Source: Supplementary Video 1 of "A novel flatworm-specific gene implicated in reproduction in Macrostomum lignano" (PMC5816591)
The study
The authors pick genes not found in humans that are enriched in dividing cells of this transparent, hermaphrodite worm (about 1 mm long), knock them down by soaking worms in double-stranded RNA, and look for effects. One such gene, Mlig020950, comes from the germline set. GFP double-stranded RNA is the negative control in the RNAi experiments.

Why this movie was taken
It is one of a pair of live recordings of sperm, one from control worms and one from Mlig020950 knockdown worms. The text cites Video 1 for the control. No label in the frames confirms this, and the rather straight cell parts visible leave some doubt whether the two files were swapped, so the treatment is uncertain. It is a single greyscale transmitted-light view, with no fluorescent marker. The paper describes an adult sperm cell as having a distal process (feeler), a head, a notch, bristles, a shaft holding the nucleus, and a brush. Sample preparation, frame interval and scale are not given for the video.

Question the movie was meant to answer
Do the sperm cells move, and if so, which parts move and in what way?

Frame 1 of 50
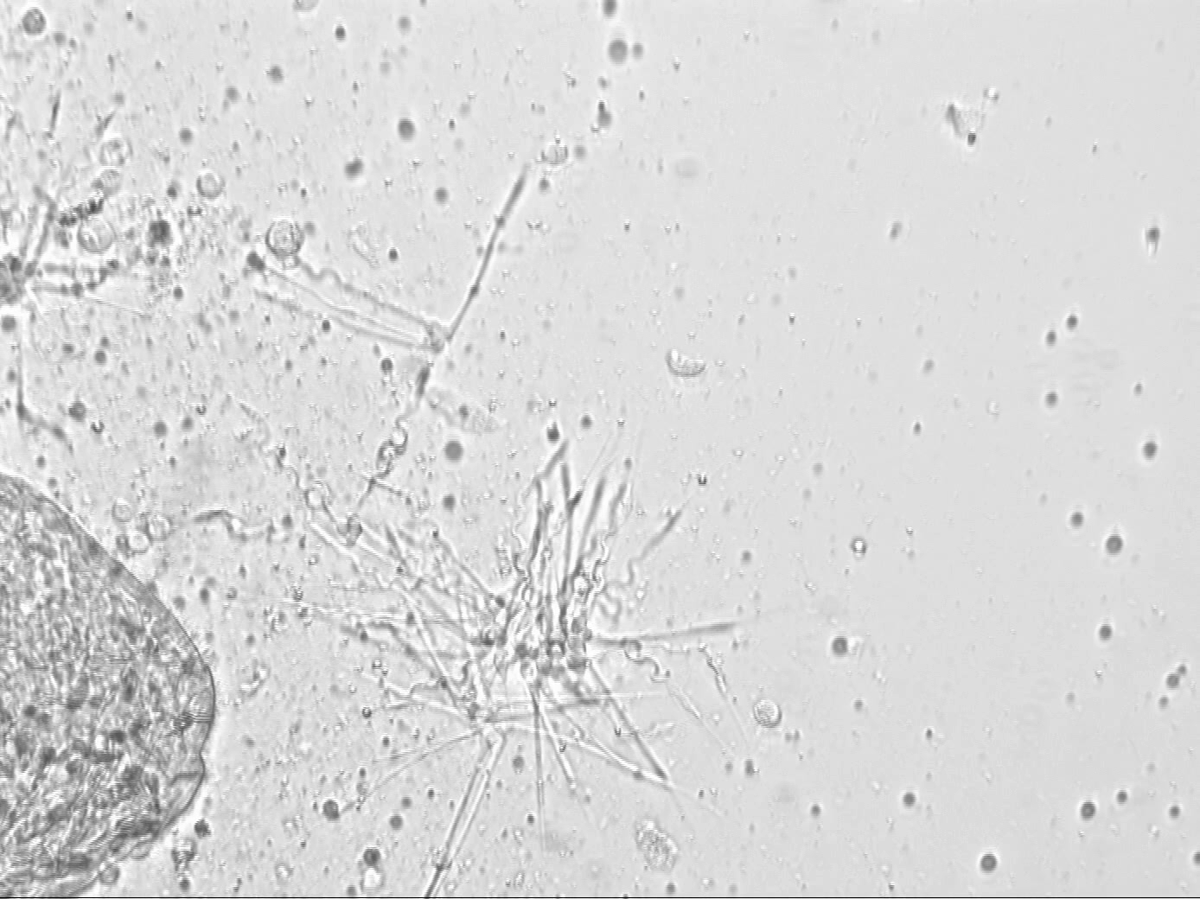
These are probably developing or mature sperm, released from the tissue of the worm whose rounded edge lies beside them. *Macrostomum* sperm are unusual: other work describes them as lacking an axoneme-driven flagellum, with rows of microtubules beneath the membrane. From front to back they have a feeler, a body ending in two bristles, and a shaft that holds the nucleus and ends in a brush [PMC2795745]. The feeler and the stiff bristles are thought to anchor the cell in the partner's female tract and resist removal when worms suck at their genital opening after mating [PMC10478486].

Here many cells radiate from a common centre, with straight, stiff-looking parts alongside thin, wavy ones. Spermatids normally stay joined in clusters of only four cells until late in maturation [PMC2795745], so a rosette with this many processes would have to be several clusters, or mature sperm tangled together. Between the rosette and a group of vesicles, one or a few cells form an isolated junction where a straight process, two or three roughly parallel processes and a coiled strand meet; I cannot assign these confidently to feeler, bristles or shaft.

The experiment asks whether losing a germline gene changes how sperm are built or move. Curved and coiled parts suggest flexibility, but one still image cannot show active bending. The treatment is also uncertain, so straightness alone should not be read as knockdown or control.

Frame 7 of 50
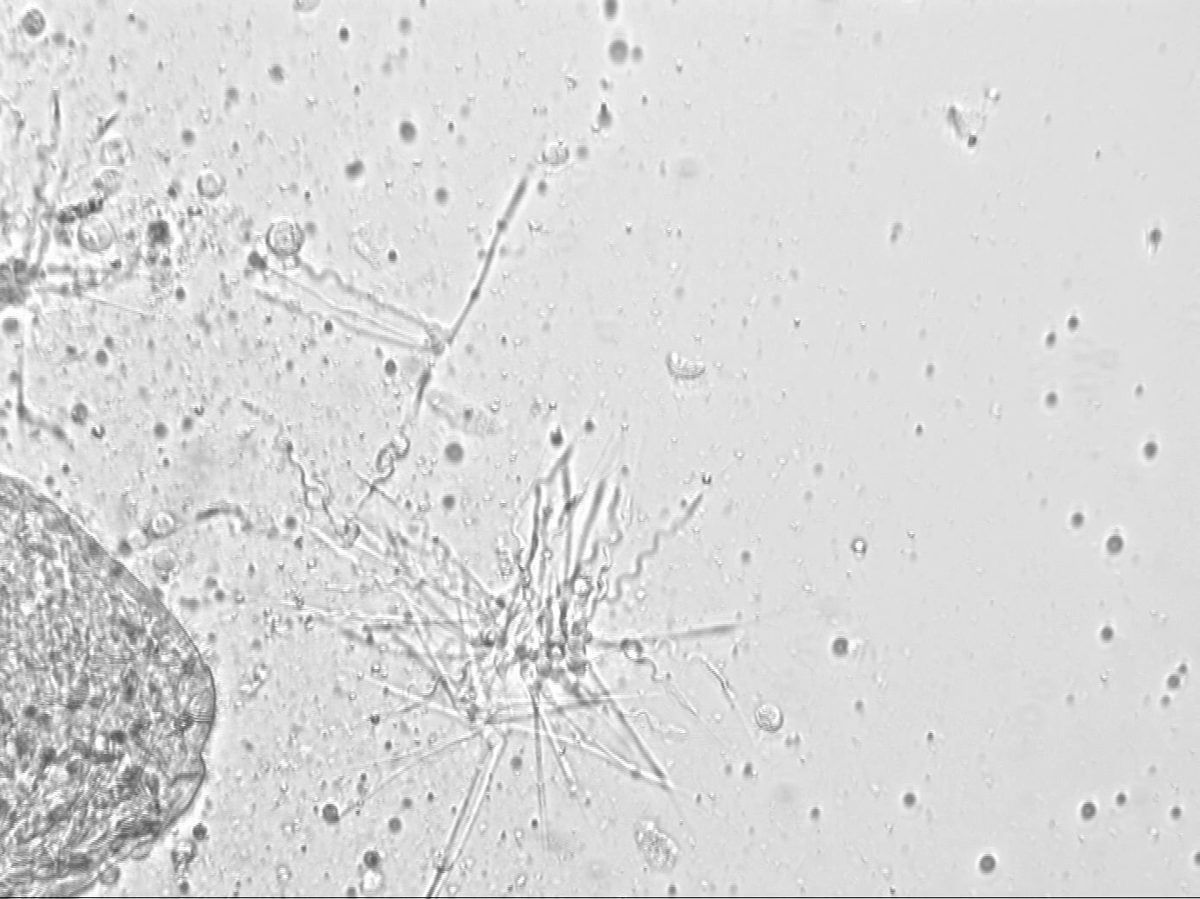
The sperm are alive enough to bend, and the movement lies mainly in their thin processes. On the far side of the rosette from the worm, one process pays out the slack loops at its base into a longer train of regular waves, so its straight tip advances and its end-to-end length grows by about a fifth. A neighbour straightens from a kink into a smooth curve and swings its outer part outward. Toward the worm, another wavy strand shifts its bends, and a strand near the tissue edge relaxes into a broader arc as the vesicles beside it rearrange. The surrounding particles and the worm's edge move far less than the advancing tip, so bulk flow does not readily explain these local changes, although some processes may also be moving in and out of focus.

The thick, straight parts of the rosette and the long process at the isolated junction keep their shape. The mobile parts are probably feelers, which are wavy in mature sperm of this species [PMC2795745], and the stiffer ones shafts or bristles. Without a conventional flagellar axoneme, bending may come from sliding between the microtubules beneath the membrane, which is a guess here. The cells flex in place rather than swim, and this alone cannot settle the treatment.

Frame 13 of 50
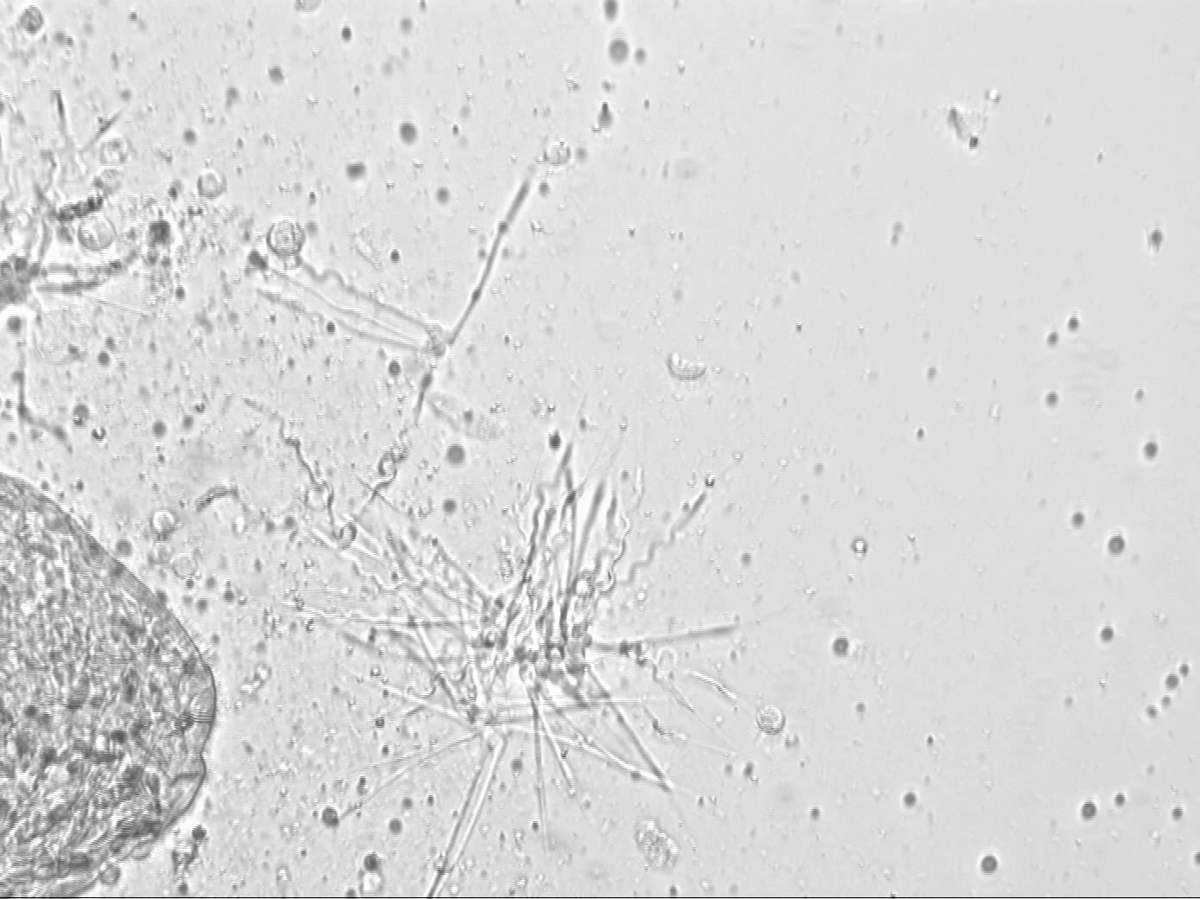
The sperm keep bending in place, and each thin process follows its own course. On the far side of the rosette, the long wave train keeps its tip where it was while its existing bends slip back toward the rosette and a small new bend appears just behind the straight tip. Bends that travel one way along a process suggest an active, slow wave. A neighbouring process swings its straight outer part by roughly 20°, so the hair-thin filament at its end now points at a round vesicle.

The wavy strand on the worm side redistributes its bends, opening some tight coils while its base stays at the same loop. The coiled strand below the isolated junction refolds its loops, and the straight dark stretch beside the junction lengthens. The strand near the worm's edge tightens from a broad arc into a hook, although part of it may have left focus. Within the rosette's fan of straight processes, one straight end carried on a wavy stretch begins to swing upright.

Such unequal changes beside nearly stationary neighbours favour active local bending over flow, with thermal or elastic motion a possible contributor. Motors sliding cortical microtubules could produce this, but the movie cannot test that. The bending gives no clear net travel, perhaps because the cells are joined or entangled.

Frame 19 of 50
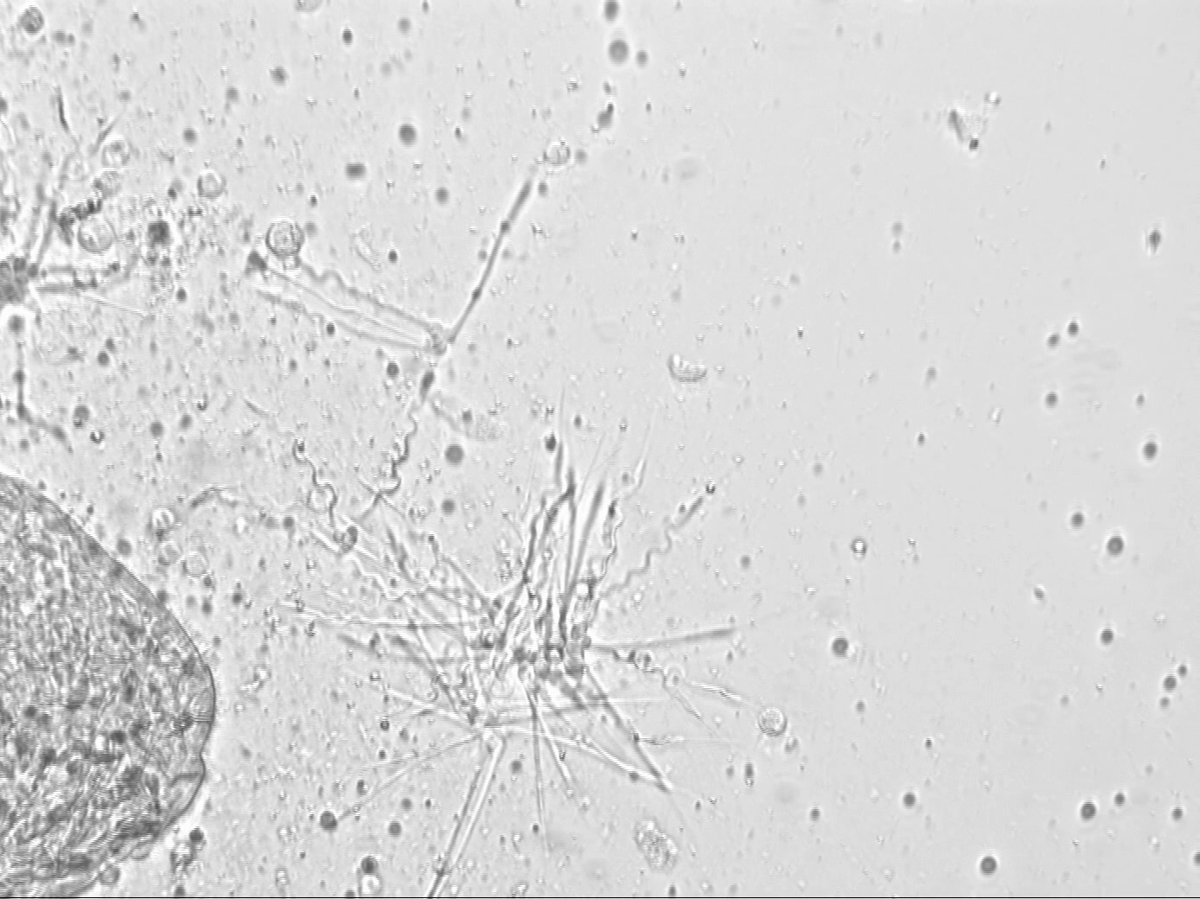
The thin processes switch between smooth and wavy shapes, and in one of them the bends run steadily in one direction. Across the rosette, the long wave train forms a deeper bend just behind its straight tip, while the older bends move further toward the rosette. The tip itself does not retreat, so new bends are being made at the outer end and passed inward. The strand below the isolated junction opens its tight loops into a chain of small, closely spaced bends that reaches the formerly smooth stretch near the junction, so the straight dark part there becomes shorter. The process aimed at the round vesicle keeps its arch-shaped bend and carries it outward, while its outer part levels further.

Bends made at one end and passed along fit an active local process better than passive unwinding, although elastic recoil could contribute. Regulated sliding or twisting of the cortical microtubules is a plausible but untested cause.

The strand near the worm's edge can now be followed back toward the rosette, so its earlier "hook" was probably only the part in focus. The straight end in the rosette's fan has now swung nearly upright without bending itself, so a stiff part can be carried by the flexible stretch beneath it. The rosette itself does not travel.

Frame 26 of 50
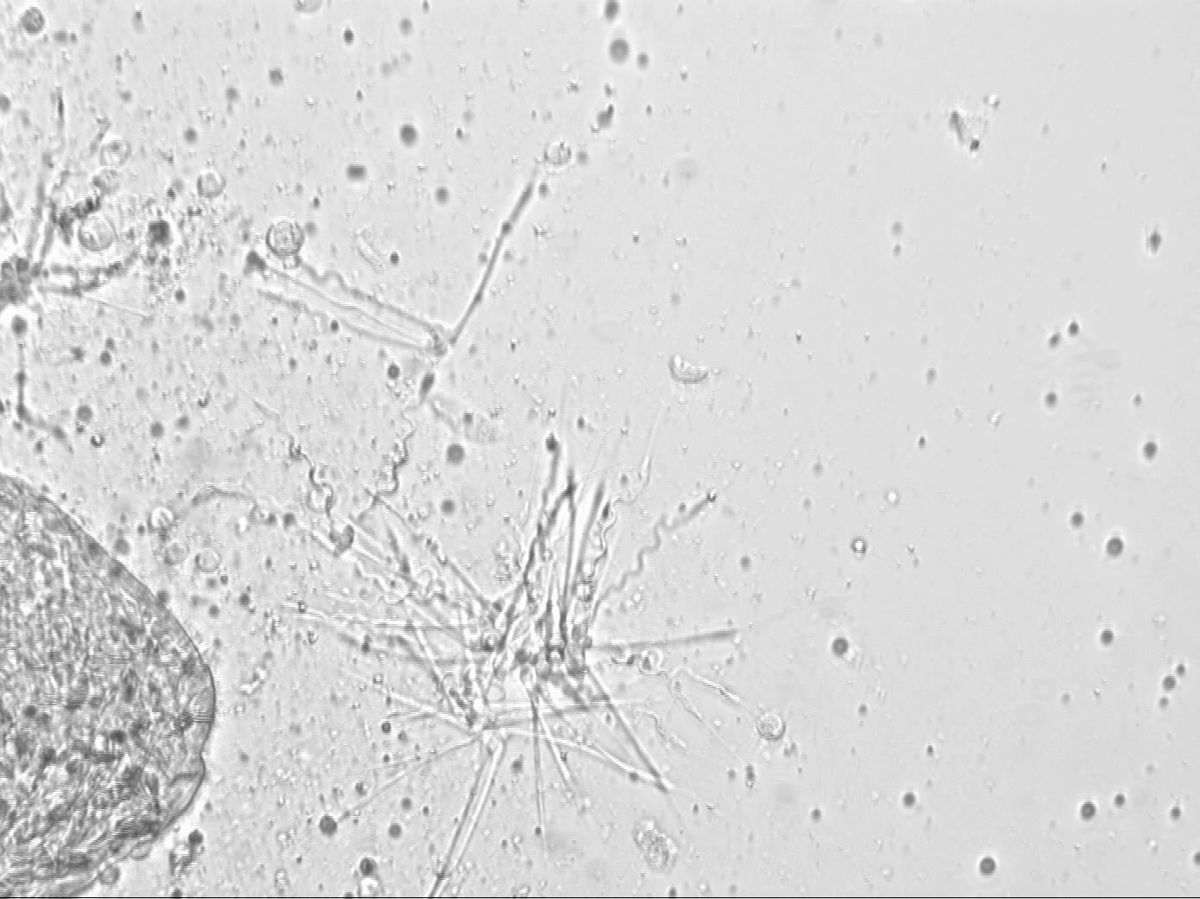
The thin processes keep reshaping locally, and this interval continues the same kinds of movement at a modest pace. On the far side of the rosette, the bends of the long wave train slip another step toward the rosette, and the outermost bend sharpens behind a straight tip that barely moves. A slow wave therefore runs from the tip toward the rosette, the reverse of a usual base-to-tip flagellar beat. In a free cell, such a wave would tend to pull the tip forward, which is only an inference here because the cells are held.

The strand below the isolated junction shifts its small bends, and its stretch nearest the junction becomes thinner and fainter, perhaps partly by leaving focus. Next to it, the wavy strand on the worm side draws its bends closer together, while its base stays at the same loop. The process pointing toward the round vesicle forms a tighter curl near the cluster.

Other processes change the spacing of their bends without a consistent direction, so the wave is clear only in this one. Forces between cortical microtubules probably drive it; elastic recoil and Brownian jostling could contribute to the rest. The straight shafts or bristles and the rosette's centre hold position, so this bending produces no net travel.

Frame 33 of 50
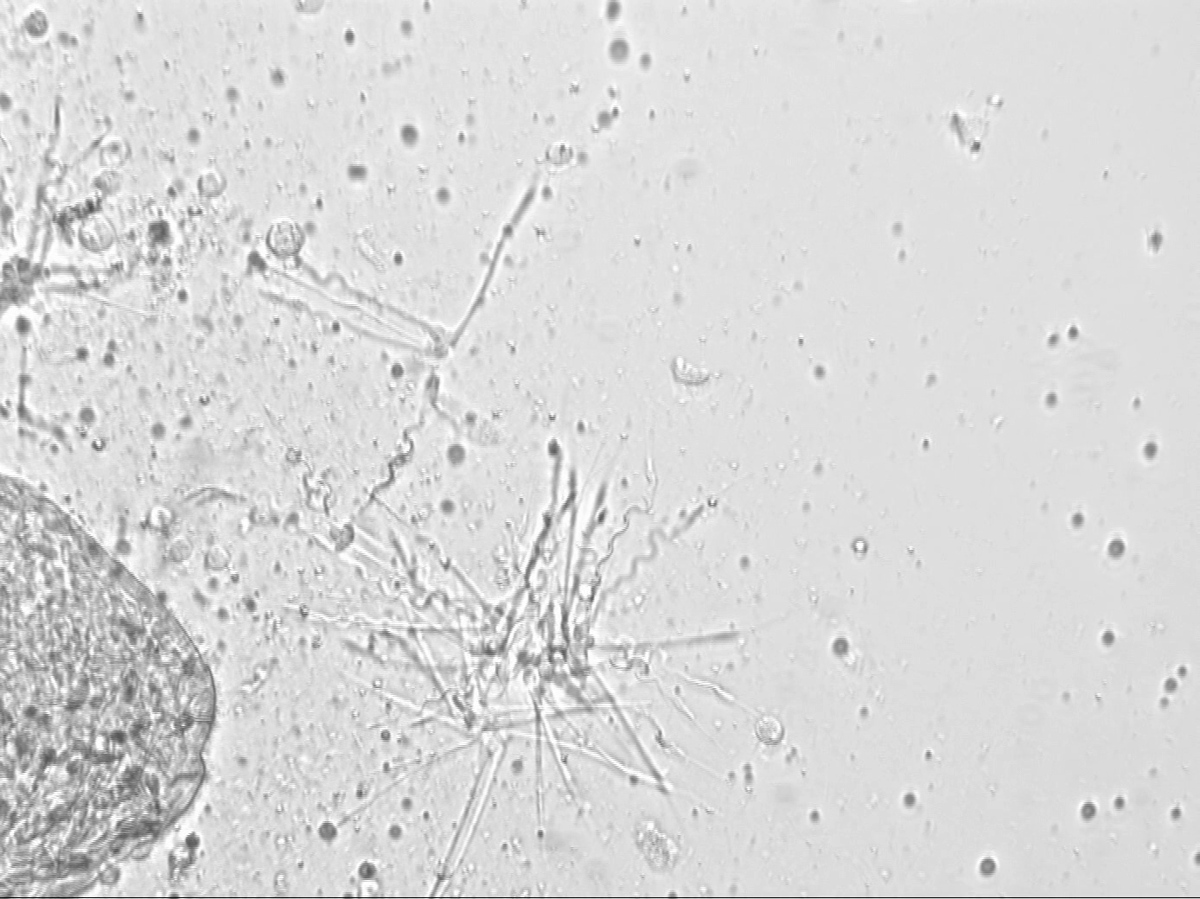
The feelers, if that is what the thin processes are, continue to recoil and unwind independently, and one stiffer part now appears to pivot. Just below the isolated junction, a short dark segment swings by about 25° into a steeper alignment. The strand beyond it draws out from clustered coils into a more continuous chain of shallow bends. Its stretch near the junction is distinct again, so its earlier fading was probably mostly a focus effect.

The neighbouring worm-side strand does the opposite, gathering its bends into a compact knot above the same basal loop. The process aimed at the round vesicle keeps its tight curl near the rosette, although its outer bend smooths. The long wave train deepens its outermost bend, and its straight tip starts to draw back toward the rosette.

Simultaneous winding and unwinding in adjacent strands is hard to explain by a shared flow or a medium-wide change. It fits locally controlled microtubule sliding or twisting, though tension and elastic recoil remain possible, and the pivot could be passive pulling by the moving strand. The straight process above the junction keeps its shape and shifts only slightly, and the rosette's stiff parts hold position, so there is still no swimming.

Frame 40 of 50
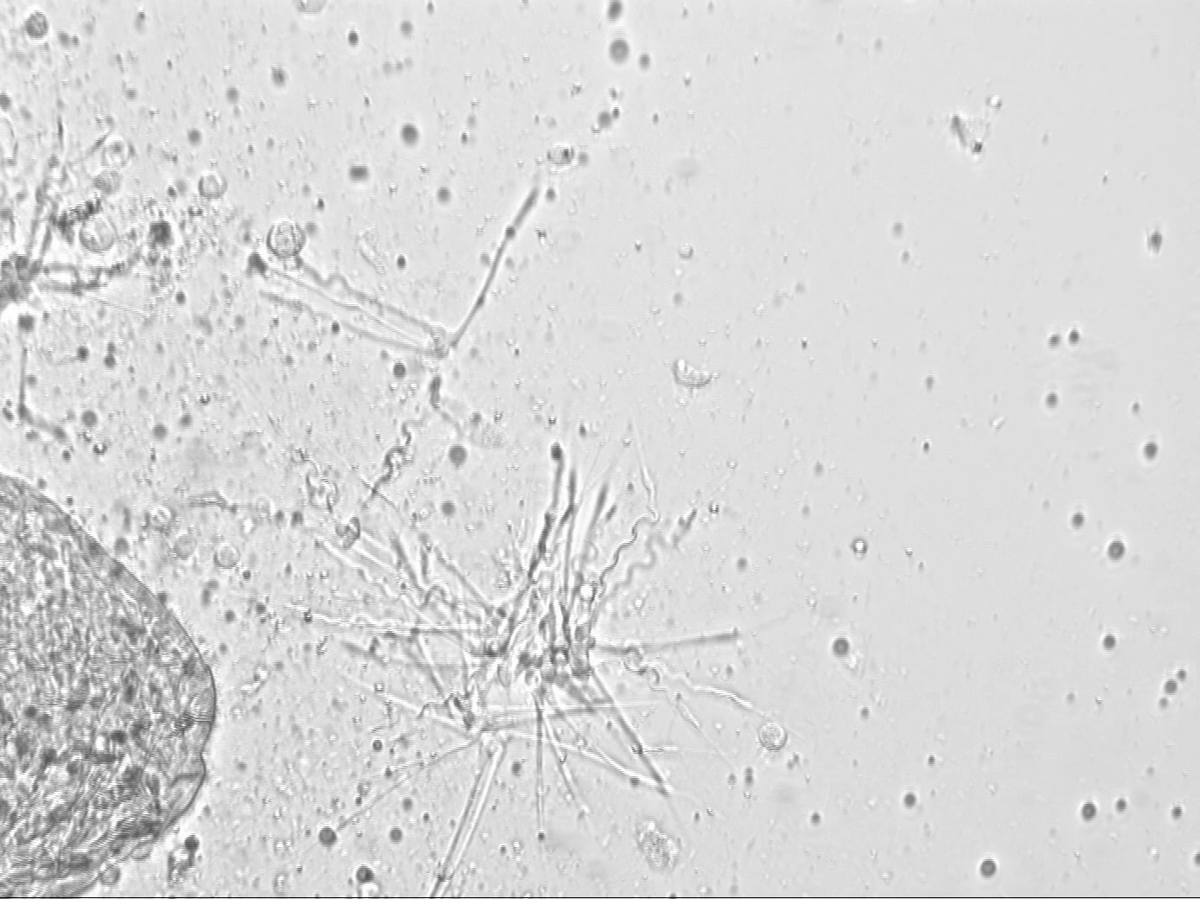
The feeler-like processes wind and unwind independently, and one shows that the change is reversible. The strand below the isolated junction had been drawn into shallow bends; it now gathers them into tighter coils midway along its length. The worm-side strand does not mirror this: it stays gathered above the same base and changes little. The short dark segment that had pivoted stays steep while the strand beyond it recoils, so the two movements are not tightly coupled.

The process leading to the round vesicle changes most. Its tight curl near the rosette opens into a run of shallow waves, so its outer part slides toward the vesicle. On the same side, the long wave train deepens the bend near its outer end, and its straight tip draws in further while older bends still slip toward the rosette.

Such local reversals favour active microtubule sliding or twisting over a single elastic relaxation, although Brownian and elastic motion could still contribute. The strand near the worm's edge flattens and fades, partly perhaps through focus. The stiff parts keep their form, and the rosette still does not swim.

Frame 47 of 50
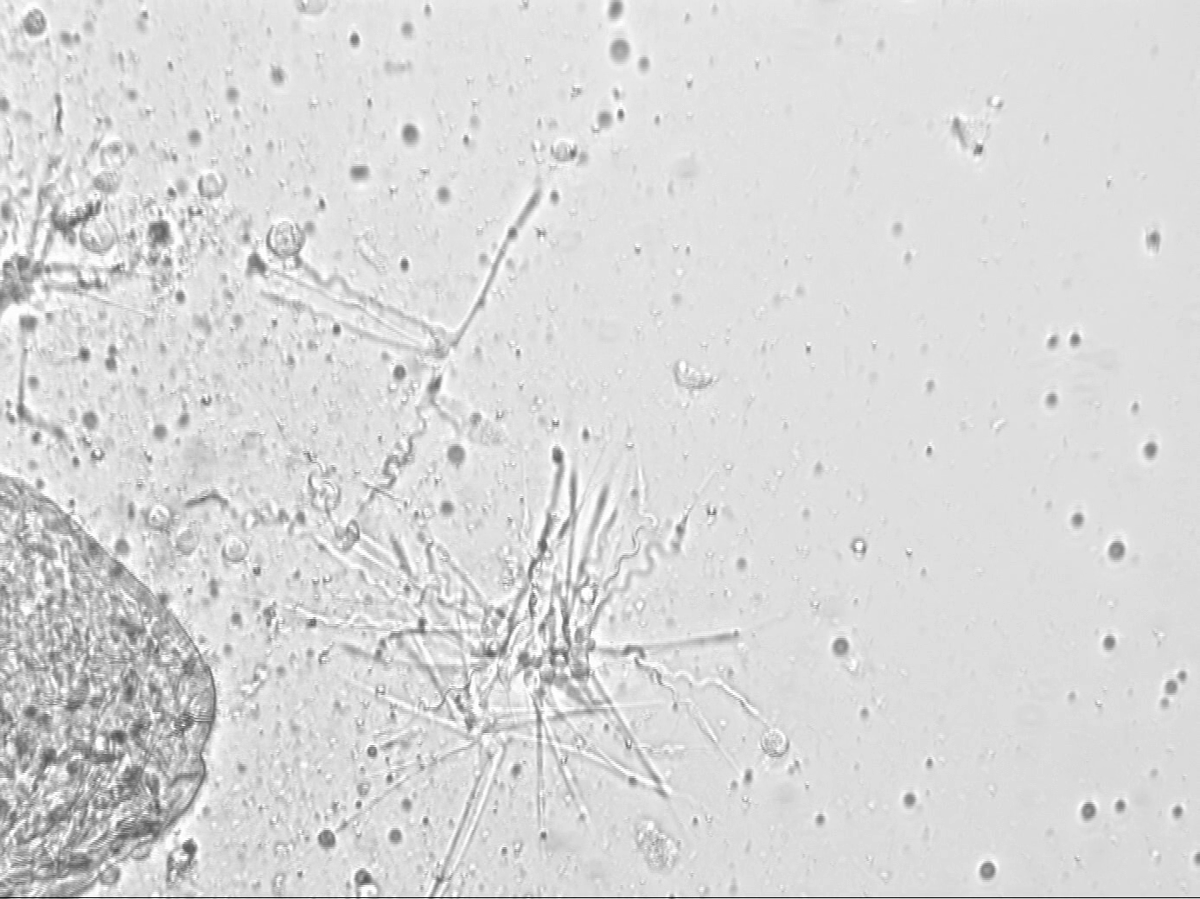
The sperm keep bending in place, and the dark segment below the isolated junction now reverses its pivot. It tilts partway back toward its earlier slant, while the strand beyond it turns from a coil into smaller, more even bends. At the strand's other end, a fine straight process that has lain across it since the start turns by roughly 10° and becomes more distinct. It may be a separate bristle or feeler tip that the moving strand carries with it.

The process leading to the round vesicle gains more distinct bends. The vesicle shifts slightly, but it has been drifting all along at a broadly similar pace, so this step does not show that the two are attached. On the long wave train, the straight tip turns more upright as the bends behind it slip another step toward the rosette. Near the worm's edge, the flattened strand kinks again, probably with some help from focus. The worm-side loops change little.

Movement therefore stays concentrated in the thin, feeler-like processes, with stiff parts mostly still or perhaps carried along. The rosette still does not travel, and this motility cannot by itself identify the treatment.

